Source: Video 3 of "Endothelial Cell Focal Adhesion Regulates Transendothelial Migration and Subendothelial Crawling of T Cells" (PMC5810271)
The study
The authors perfuse mouse T cells (DO11.10 T blasts) over a monolayer of mouse brain endothelial cells (bEnd.3) on gelatin-coated glass, and use label-free microscopy to study how T cells interact with the basal side of the endothelium. By the methods, the monolayer was treated with TNF-α for 4 h, then SDF-1α, and imaged under flow (2 dyne/cm²) at 37°C.

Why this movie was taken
It shows representative T cells in subendothelial crawling, i.e. moving between the endothelial cells and the glass. Left: differential interference contrast (DIC). Right: the same field by interference reflection microscopy (IRM), where darker means membrane closer to the glass; dark endothelial spots are taken as focal adhesions, and T cells under the monolayer also look dark. No fluorescent marker. Red and blue patches are author-drawn marks on selected endothelial focal adhesions; any coloured outlines are probably T cell boundaries. Frames 20 s apart, clock mm:ss, 00:00 to 19:40. Scale bar probably 10 µm (given for the related figure, not this caption).

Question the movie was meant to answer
How do T cells move under the endothelial layer, and how do they and the marked focal adhesions affect each other, if at all?

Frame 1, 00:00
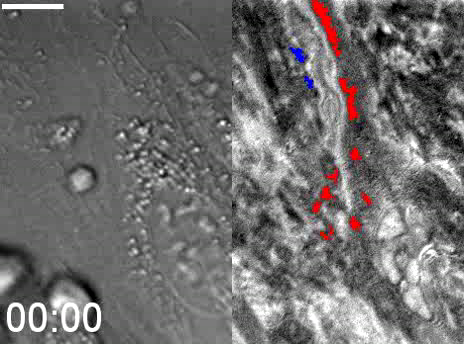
A TNF-α-inflamed brain endothelial monolayer sits on gelatin-coated glass, held down by focal adhesions, where integrins link the matrix to actin bundles. TNF-α normally raises endothelial ICAM-1 and VCAM-1, which T cells grip through LFA-1 and VLA-4, while SDF-1α signals through CXCR4 to promote integrin activation and crossing. A T cell that has crossed must then squeeze between the endothelial base and the glass, a space pinned shut wherever an adhesion holds. The experiment asks whether those anchors steer or block the T cell, or whether the T cell displaces or dismantles them.

At this point the endothelium is spread and anchored. Its granular organelles cluster in DIC, probably around a nucleus, and its base shows many dark close contacts in IRM, some elongated like focal adhesions under tension. The larger marked set flanks a bright strip where the membrane stands off the glass, possibly a cell border or a ready-made channel; a marked pair lies on its other side. Two large, rounded, refractile cells at the edge of the field are probably T cells still above the monolayer; the smaller round body is uncertain. I cannot yet identify a T cell underneath: no outline is drawn, and endothelial contacts are similarly dark.

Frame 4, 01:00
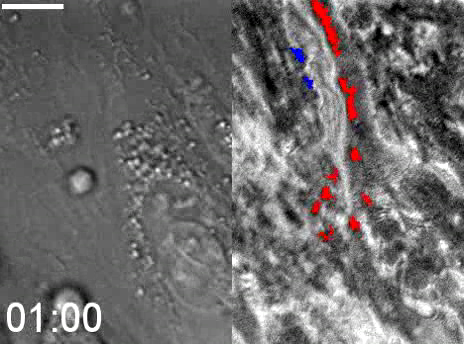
A T cell now appears to be crawling beneath the endothelium toward the lower end of the larger marked adhesion set. A low, smooth-edged body emerges in DIC beside the granular organelles, without the bright, refractile rim of the cells above. In the same place, IRM shows bright separations giving way first to curved fringes, then to dark patches. The T cell is probably wedging the endothelial base off the glass at its front, its sloping membranes producing the fringes, then pressing its own underside onto the substrate behind. Actin-driven protrusion is the likely motor. The bright patches at the start were therefore probably early signs of this cell.

Within a minute the front advances several micrometres, if the bar is 10 µm, and its bright rim reaches the nearest marked adhesions. The drawn marks are the same in each frame and cover the anchors beneath, so contact has begun but neither yielding nor blocking can be read from them. Meanwhile, one rounded T cell above the monolayer leaves the field.

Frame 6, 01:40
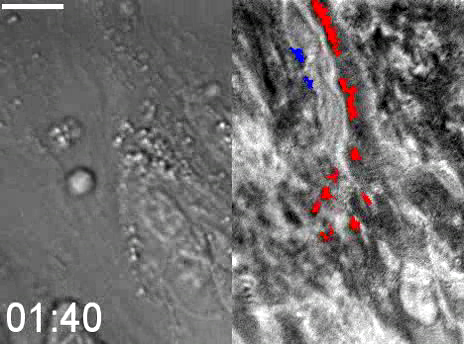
The T cell is now threading its front between two marked focal adhesions at the lower end of the larger set, using the gap between them rather than visibly removing either. A bright separation first opens in this gap, then dark close contact replaces it. This supports the earlier idea that the front lifts the endothelial base and the T cell then spreads against the glass. The leading contact advances several micrometres in 40 s, fast enough for amoeboid, actin-driven crawling.

The drawn marks cover both flanking adhesions and would look the same if these weakened, so their response cannot be followed here. Their anchorage may confine the protrusion and force the T cell to narrow.

Behind the front, the T cell's body stretches into a ridged, elongated form in DIC and endothelial granules shift around it, suggesting that it deforms the cell above. The broad bright region at its trailing end is probably a raised rear, or endothelium not yet resettled onto the glass.

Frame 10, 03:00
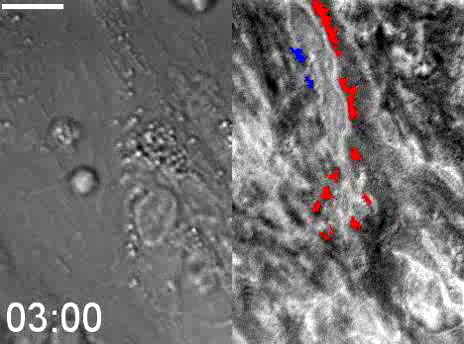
The T cell abandons the gap between the two marked adhesions and slides along their outer side. Its dark contact briefly bulges into the gap at 02:00, but by 02:20 that lobe has given way to brighter membrane, while close contact lengthens along the adhesions into a dark band of about 15 µm. What I called threading was therefore a short-lived probe, not passage. The band grows mainly at the end away from the bright strip, by about 3 µm within 20 s, then slows.

Probably the flanking anchors pin the endothelial base too tightly for the bulky cell body or nucleus to follow, and actin polymerisation wins at a competing front where the membrane lifts more easily. Chance turning could look the same, and the drawn marks would hide any loosening of the anchors themselves.

In DIC, an oval outline about 7–8 µm across sharpens beside the adhesions, possibly the T cell's nucleus or rounded body behind its front, though an endothelial nucleus is not excluded.

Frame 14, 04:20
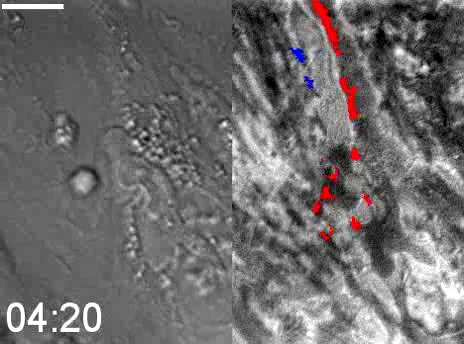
The T cell reverses its leading side, driving a new front through a wider neighbouring gap between marked adhesions while its former front withdraws. At 03:20 a dark lobe appears at this roughly 7 µm gap; by 03:40 it has crossed into the bright strip. It then spreads along the opposite row of adhesions and, by 04:20, around the uppermost one. Meanwhile the old extension becomes blunt and pulls back about 6 µm, so the long band I described was another temporary protrusion.

The DIC oval bends into a narrow, folded outline near the gap, and a smooth-edged lobe emerges beyond it, strengthening the view that the oval is the T cell's body or nucleus. Actin polymerisation probably drives the new front while myosin contraction retracts the old one. The loosely attached strip probably offers less resistance. In other work by fluorescence, neutrophils squeeze between endothelial focal adhesions about 6 µm apart on average, down to 2 µm (PMC8167051), so a 7 µm gap is a plausible door.

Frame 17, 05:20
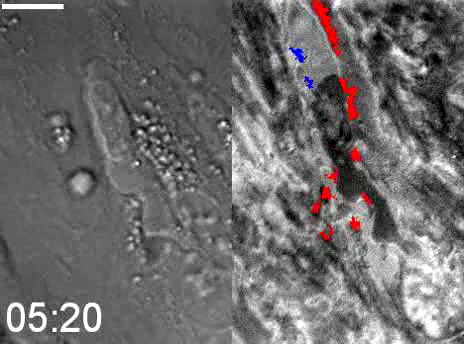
The T cell now commits to the wider gap, and most of its body moves through it into the bright strip between the larger marked set and the marked pair. Its front advances about 11 µm in one minute, fastest in the last 20 s, while its rear draws up roughly 5 µm, mostly by 05:00. In DIC, the folded outline straightens into a long, smooth body with an elongated oval inside its leading half, probably the nucleus, squeezed through and now ahead of the gap. Rear myosin contraction may have helped push it.

The endothelial base comes off the glass ahead of the T cell's contact. By 04:40–05:00 the mottled membrane around the marked pair has turned smooth and pale, while the dark contact is still several micrometres away, so the strip widens toward the pair before the cell spreads there. The crawling body probably levers up the base in front of it, loosening the surroundings of these anchors; the pair's own marks remain drawn. This makes the strip a low-resistance channel that the T cell itself enlarges.

The cell narrows and bends between the flanking marks, which fits steering. Its front now lies beside the lower adhesion of the pair.

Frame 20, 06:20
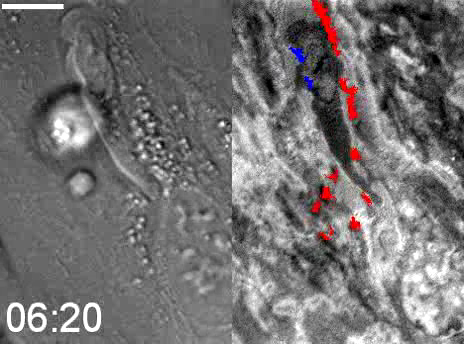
The T cell travels up the low-resistance channel and briefly tests a side exit between the marked pair of adhesions. At 05:40 its leading contact reaches the pair, and by 06:00 a dark lobe has pushed through their gap, only about 5 µm centre to centre, while a second lobe advances along the opposite row. By 06:20 the side lobe has mostly withdrawn and the front has spread past the upper adhesion of the pair, about 10 µm beyond its 05:20 position. Competing actin-driven protrusions probably sample both routes, with the wider channel admitting the bulky cell body. The nucleus-like oval stays near the front, in line with the channel.

The rear narrows to a thin tail between the flanking adhesions and shortens by about 6 µm, mostly in the last 20 s, suggesting adhesion release and myosin contraction. Behind it, bright membrane shows that the endothelium has not yet resettled onto the glass.

The route along the channel fits steering by the anchors. The state of the pair itself is uncertain, because the base around it had already lifted before the cell spread there and the drawn marks cover the spots. The large rounded cell now overhead is probably another T cell above the monolayer.

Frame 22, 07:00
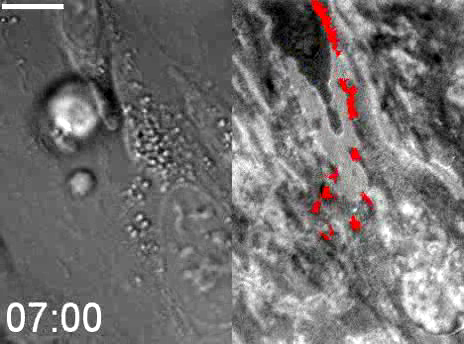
The T cell overruns the small pair of focal adhesions that partly bordered its channel. Both marks on the pair vanish by 06:40, and by 07:00 their sites lie within or at the edge of the cell's broad dark contact, which has widened to nearly 10 µm. A steering-only reading is therefore too simple: the T cell may also displace or dismantle some anchors. The endothelial base had already lifted around this pair before contact arrived, so peeling of the membrane from in front could have strained the integrin bonds, with the spreading cell completing their rupture or disassembly. However, T cell contact is equally dark in IRM, so the mark's removal reflects the authors' judgement, and hidden adhesions remain possible.

The front and much of the nucleus-like oval move out of the field. The tail follows, withdrawing about 13 µm in 40 s at a fairly steady pace, consistent with adhesion release and myosin contraction. It leaves a smooth, pale wake between the marks of the larger set, so the endothelium still stands off the glass, probably keeping the route easy to re-enter.

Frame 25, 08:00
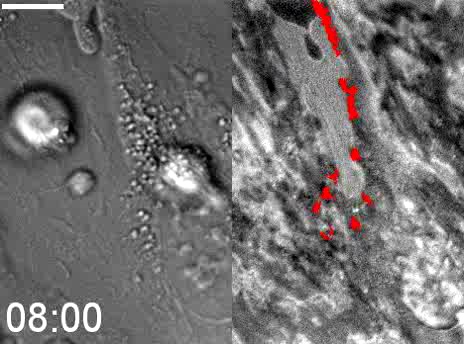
The T cell finishes pulling its rear through the channel. The tail tip withdraws about 12 µm in a minute, slowing from nearly 5 to about 3 µm per frame. By 08:00 DIC still shows a blunt, continuous tail, but IRM shows an isolated dark contact at its end, with paler membrane towards the body. The neck has probably peeled off the glass first, leaving the tip's integrins as the last anchor against myosin-driven contraction.

The departing cell uncovers a broad, smooth pale wake where its close contact had been. No obvious adhesion-like spots reappear inside it, although small dark spots remain near its margin. The membrane around the lost pair is about a sixth brighter than at the start, whereas beside the surviving marks it has returned on average to its starting level. This strengthens the case that the base was detached around the pair and that the pair was displaced or dismantled rather than hidden, while the larger set's surroundings survived the passage.

Endothelial granules spread alongside the vacated path, possibly as compression eases. A second, rough, refractile T cell arrives beside them. IRM shows no matching new contact, so it is probably crawling above the monolayer.

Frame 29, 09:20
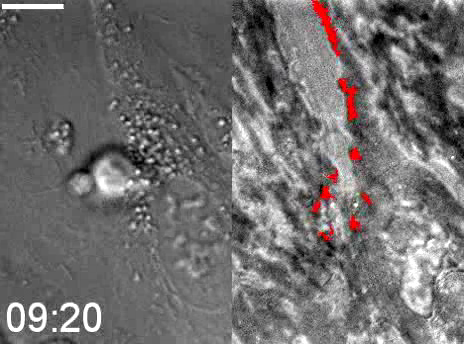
The first T cell finishes leaving the field, withdrawing its tail roughly 4 µm per frame until it is gone by 09:00. Its dark rear contact leaves with it, consistent with adhesion release and continued myosin contraction. The endothelial base does not close the broad, pale route. Only the lower neck becomes more mottled, perhaps the start of resettling. No obvious dark spots return in the open wake, so reassembly of the lost pair is not visible within this field.

Beneath the nucleus-like region, something new starts to push in from the edge of the field. From 08:40 a grey, even patch with a sharp rim invades the bright, raised base in IRM and grows through 09:20, while no refractile cell lies over it in DIC. It could be the front of another T cell under the endothelium, or the endothelial base resettling.

Above the monolayer, the second T cell crawls about 11 µm in 80 s and touches the small round body. It crosses the channel without a matching IRM contact, supporting luminal migration. I called this cell rough, but it looks smoother as it clears the granules, so its texture was largely endothelial. The other rounded T cell drifts slowly, then vanishes between 08:40 and 09:00, probably detached by flow, leaving granules visible beneath.

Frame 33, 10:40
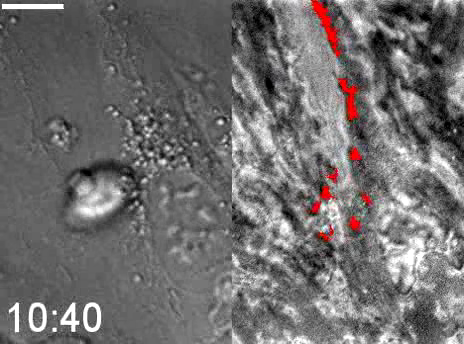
The endothelium begins to settle back into the route vacated by the first T cell, while another T cell probably advances beneath it near the nucleus-like region. The smooth pale wake narrows and becomes mottled from its lower neck upward. Its upper part stays pale, so closure is partial. The base is probably making patchy, weak contacts with the glass; restored focal adhesions cannot be claimed, and the lost pair does not visibly return.

Under the nucleus-like region, the grey patch that entered from the edge of the field grows into a rim-edged lobe, its rim advancing about 4–5 µm. Behind it a dark contact appears and spreads from about 3 to 13 µm² between 10:20 and 10:40, and a smooth, folded edge enters in DIC without a refractile halo. Lifting at a rim followed by close contact repeats the first T cell's entry, so this is probably a second cell on the basal side. Where it crossed the monolayer is out of view.

Above, the luminal T cell stops travelling and spreads over or against the small round body, which shows as a rounded lobe bounded by a notch. Most of this happens by 10:00; a protrusion at 10:20 then withdraws. It lies over the lower marked adhesions without adding a matching dark contact, so it remains luminal, probably probing, with no visible crossing.

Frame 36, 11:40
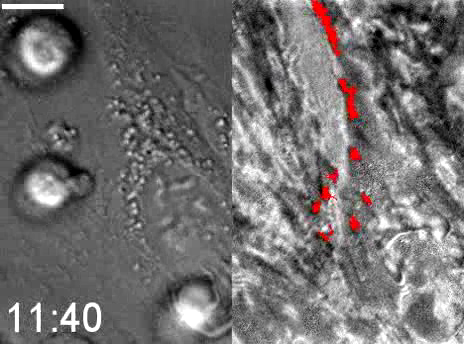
The second basal T cell keeps pushing under the endothelium beside its nucleus-like region. In IRM its grey, rounded lobe now carries a sharp bright rim and displaces the bright, raised base, while the dark contact behind it stays pressed to the glass. Curved, fold-like contours in DIC follow the same place, without the dark halo of cells above. As in the first cell's entry, the front lifts the endothelial base, then spreads behind it. The rim advances about 3 µm after 11:00, mostly in the last 20 s, and stays several micrometres from the nearest marked adhesions.

Above the monolayer, the luminal T cell rounds up, then pivots about 8 µm around the small lobe, mostly after 11:20. The lobe stays put, favouring a separate attached body, although a fixed adhesive tail is possible. Two more refractile T cells appear by 11:40, one over the new basal contours; flow probably delivered them.

The old route stays pale above and patchy below, so resettling remains incomplete.

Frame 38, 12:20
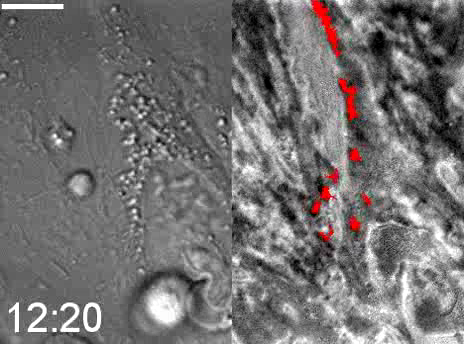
The second basal T cell strengthens its hold on the glass as it pushes under the endothelium beside the nucleus-like region. In IRM its leading lobe fills with close contact, first as a small dark patch at 12:00 and then as a broad one by 12:20, while its bright rim advances steadily by about 3 µm toward the marked adhesions. This supports a lifting front followed by spreading, probably driven by actin and secured by integrins. In similar cultures, T cells under the endothelium stop moving when LFA-1 is blocked (PMC4800500). The front is now within about 2 µm of the lowest adhesion on that side, so neither blocking nor displacement is shown yet. Its older contact persists behind a sharp bright ridge, probably as the cell's trailing lobe, though another T cell is possible.

Above it, the rounded T cell shifts about 5 µm without the basal contact following, uncovering folded outlines in DIC. Separate cells are therefore likely, although a neck-like link leaves a partly crossed cell possible.

The luminal T cell that pivoted slides away and leaves the field, but the small round body stays, confirming that it was not the cell's tail. The upper rounded cell is gone by 12:00, perhaps carried off by flow.

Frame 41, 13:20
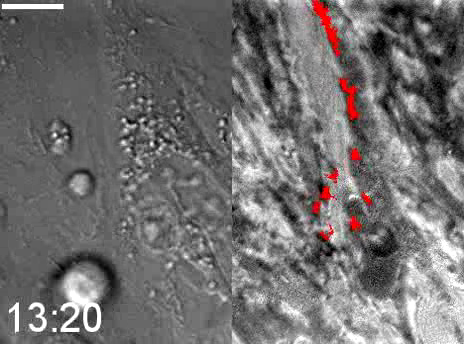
The second basal T cell repeats the first one's opening moves: it reaches the two marked adhesions, probes the gap between them and extends along their outer side. Its close contact advances roughly 9-10 µm in a minute, accelerating, and by 13:20 a dark band reaches past the upper adhesion while a small, bright-capped lobe enters the gap. Two cells making the same choices suggests that the anchors, or the loosely attached membrane between them, guide actin-driven protrusion. The drawn marks cover the anchors, so whether they loosen under this contact is not visible.

The dark area behind the ridge becomes continuous with the front at 13:00, then turns bright by 13:20, so it was probably this cell's trailing lobe, drawn in by myosin contraction. In DIC, the folded contours resolve into an oval beside the adhesions, probably the nucleus or cell body, not yet through.

The rounded cell above shifts about 15 µm in the last 20 s, perhaps carried by flow, while the basal contact stays. This makes my earlier idea of one partly crossed cell unlikely.

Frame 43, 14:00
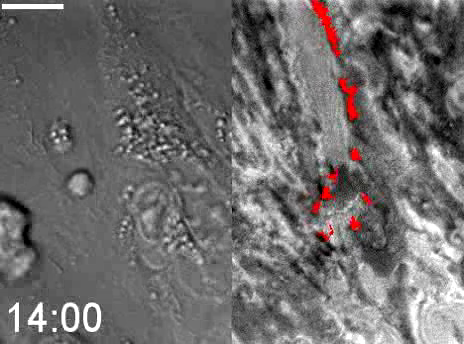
The second basal T cell now re-enters the first cell's route, pushing a front into the half-resettled channel. By 13:40 its lobe, unlike the first cell's brief probe, has crossed the narrow gap between the two marked adhesions as dark close contact. By 14:00 brighter membrane replaces contact behind it there, while the front spreads along the opposite row and appears joined to the body through the wider gap. The entry point has thus probably shifted to the same gap the first cell used.

The front gains about 5-6 µm in 40 s, while the rear draws up several micrometres at a steady pace, consistent with actin-driven protrusion and myosin contraction. In DIC, the oval elongates beside the gaps and granules clear ahead of it; this is probably the nucleus or body, not yet through.

Reuse of one gap by two cells supports steering, although the drawn marks cannot show whether its anchors weakened. The endothelial base, only weakly reattached, may explain the quicker entry of this front, though cells could simply differ.

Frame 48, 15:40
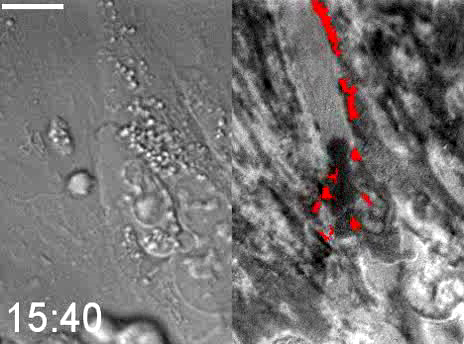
The second basal T cell has its front in the channel, but its bulky body has stalled outside the marked adhesions. Close contact now runs continuously through the wider gap, confirming the switch of entry point. The front creeps only about 4–5 µm in 100 s, at roughly 1 µm per frame, and in DIC a smooth lobe emerges there beside the granules. Behind it, the nucleus-like oval rounds up and still lies outside the gap. IRM contact beneath it gives way to paler, folded fringes, so the body probably props the membrane off the glass.

The rear draws in about 2 µm by 14:40, then stalls and spreads sideways. Between 15:20 and 15:40 a new dark lobe fills about 5 µm of the channel's lower end, opposite to the front. Competing protrusions may be dividing the pull, or the nucleus may be limiting passage. The front entered quickly, but body passage is slower than in the first cell, whose body was mostly through within two minutes of its front's entry.

A body held up at the gap fits a mechanical limit set by the anchors there, although the drawn marks hide them. The large luminal T cell moves past without altering basal contact.

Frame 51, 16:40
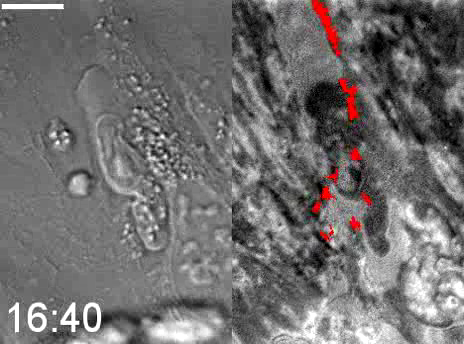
The second basal T cell breaks its stall and squeezes its bulky body through the wider gap, the one the first cell used. The nucleus-like oval bends toward the channel by 16:00, then elongates through, and by 16:40 lies mostly inside, joined by a narrow waist to a tail still outside. The front accelerates, gaining about 1, 3 and 5 µm in successive frames, so front and body advance together once the bulk yields.

The competing lobe at the channel's lower end shrinks by 16:20 and is gone by 16:40, leaving pale membrane. Resolving onto one front probably concentrated traction, though nuclear deformation could have been the limiting step. Close contact gives way to a pale, fringed patch under the passing oval, suggesting that this part arches off the glass while the front grips it.

Ahead of the front, the pale strip spreads outward by a micrometre or two before close contact arrives, so this cell too probably levers the endothelial base off the glass in advance. The tail narrows to roughly 4 µm but its tip barely moves, so it probably remains anchored while myosin contracts the rear. Endothelial granules shift aside.

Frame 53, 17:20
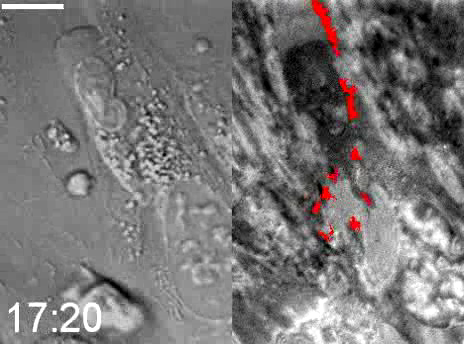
The second basal T cell releases its anchored tail and draws nearly all of itself through the wider gap into the channel. The tail tip outside the gap withdraws about 3.5 µm by 17:00, then leaves its former site entirely by 17:20, with only thin traces of contact left near the gap. The front gains about 2 µm, then 4-5 µm, so rear release and forward extension speed up together. Integrin detachment under myosin contraction probably freed the rear while actin drove the front.

The nucleus-like oval clears the gap and lies beside the upper marked adhesions. At 17:00 rounded pale patches show the mid-body standing off the glass behind a separate front contact. By 17:20 these have shrunk and contact is nearly continuous, with the front spread to about 8 µm, probably as the cell relaxes after the constriction.

The cell keeps between the marked rows, which fits steering, though the drawn marks cannot report whether the adhesions beneath them changed. Outside the gap, the vacated site stays pale, so the endothelium has not yet resettled, while granules line the T cell's trailing side.

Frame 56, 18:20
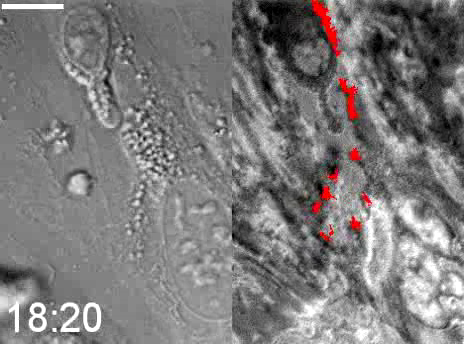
The second basal T cell moves up the channel in its polarized crawling form, with broad close contact in front, a rounded body behind it and a narrow tail. The front gains about 4 µm by 17:40, then leaves the field. The tail withdraws roughly 12 µm through the gap, slowing in the last 20 s, consistent with integrin release and myosin contraction.

Under the nucleus-like oval, a pale patch reopens and rounds into a disc ringed by close contact, so last note's post-constriction relaxation was brief; the nucleus probably arches the cell off the glass. Bright granules travel with the tail, so they are probably T cell organelles; mitochondria, for example, gather in the T cell uropod (PMC3428288).

The cell again follows the channel between the marked rows, which fits steering. A dark patch beside the gap persists after the tail leaves, so it is probably an endothelial contact, or a remnant of the cell's grip. At the former entry site, the pale pocket narrows and gains a bright rim, suggesting partial endothelial resettling.

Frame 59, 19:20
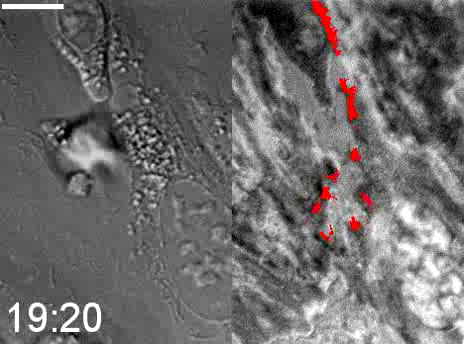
The second basal T cell shortens and thickens its rear as its body moves on up the channel. Its nucleus-like oval partly leaves the field, while the narrow tail becomes a broad cone packed with granules, consistent with a uropod contracted by myosin. The tip withdraws about 2 µm in each of the first two frames, then nearly stops. In IRM the pale disc moves away with the oval, and by 19:00 the rear forms one dark wedge, so it probably re-grips the glass, which may explain the slowing.

The endothelium is again left raised in a smooth pale wake. Its repair starts at the margins: beside the marked adhesion on the outer side of the wider gap, membrane darkens by about a third within a minute, so close contact is probably returning there, and the rimmed pocket at the former entry site blurs and greys. The dark patch inside the gap loses its upper part by 19:00, so that part may have been a T cell remnant rather than lasting endothelial contact.

By 19:20 another refractile T cell arrives overhead, probably luminal because no matching contact appears.

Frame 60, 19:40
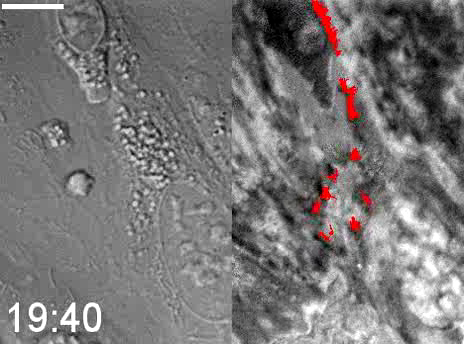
The second basal T cell pauses in the channel rather than withdrawing further. Its tail tip stays within about 1 µm of its 19:20 position and its dark contact wedge persists in IRM, supporting the idea that the rear has re-gripped the glass. In DIC the nucleus-like oval rounds to about 7 µm across, granules pack between it and the tip, and a clear, blunt lobe caps the rear. Myosin contraction against a held contact probably compacts the cell, though its front is out of view and may have slowed too.

The channel stays pale. Darker membrane persists beside the outer marked adhesion of the wider gap, and a small dark spot remains within the gap, so endothelial contact is probably returning at the margins first. Overhead, the refractile T cell is gone within 20 s, probably carried off by flow, while the small round body remains.

Overall, both T cells probed and then took the same wider gap, which suggests that adhesions steer crawling. The endothelial base also lifted ahead of the first cell around the pair whose marks later vanished, so some anchors may be displaced or dismantled, but the drawn marks cannot prove either outcome.

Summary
T cells crawl between the endothelial base and the glass, probably by actin protrusion, integrin grip and myosin-driven rear contraction. They lift the base, then spread as dark close contact. From 01:00 the first T cell emerges near the endothelial nucleus-like region, briefly probes a narrow gap between adhesions, extends outside it (03:00), then takes a wider gap (03:40–05:20) into a raised channel. By 05:00 the base has also come off the glass ahead of the cell's contact, around a small marked pair of adhesions. The cell moves up at about 10 µm/min. The pair's marks vanish by 06:40, and its tail leaves by 09:00. The endothelium resettles only partly (10:40). A second basal T cell probably enters from the edge of the field from 08:40, with clear close contact by 10:40. It reaches the same adhesions, crosses the narrow gap with its front (13:40) and switches to the wider gap. Its body stalls until about 15:40, then squeezes through by 17:20. It pauses in the channel at 19:40. Other T cells, probably luminal, crawl, settle or drift above.

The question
Partly answered. Both T cells probe, reverse and deform, then pass through the same gap in the larger set (03:20–05:20 and 13:20–17:20), so anchors probably steer them. By fluorescence, neutrophils likewise deform around endothelial focal adhesions and leave them intact (PMC8167051). The small pair may be an exception: the membrane around it turns pale before contact arrives (04:40–05:00), its marks vanish as the cell spreads over it (06:40), and its site is still pale at 10:40, while membrane beside the larger set is on average back to its starting brightness at 08:00. This suggests detachment of the base there, with displacement or disassembly of the pair. However, the larger set's marks are a fixed overlay throughout, so they say nothing about whether those adhesions moved or weakened, and T cell contact in IRM hides adhesions beneath it. Two cells in one field cannot prove cause. Fluorescent paxillin would help.

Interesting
1. The second T cell reuses the first one's wider gap and channel, where the endothelium stayed raised (09:20–17:20), and the pale strip widens ahead of both cells. Early crossers might leave low-resistance tracks. Confidence is low to moderate, because the strip was partly raised at 00:00 and this is one follower. Test: compare many first and later paths with randomised paths, varying the delay between cells.

2. The second cell's front is through the gap by 14:00, but its nucleus-like oval passes only around 16:40. The nucleus may limit passage. The stall is clear, the cause only moderately so, since a competing lobe disappeared as the body passed. Test: label nuclei, alter lamin A/C in the T cells, and inhibit myosin II.

3. A pale disc ringed by close contact travels beneath the second cell's oval (17:40–19:00), while its rear contact persists to 19:40. The nucleus may arch the cell off the glass, leaving grip at front and rear. The disc is clear, its explanation uncertain, because IRM fringes can mislead. Test: multi-wavelength IRM or TIRF with nuclear and LFA-1 labels, plus traction microscopy.

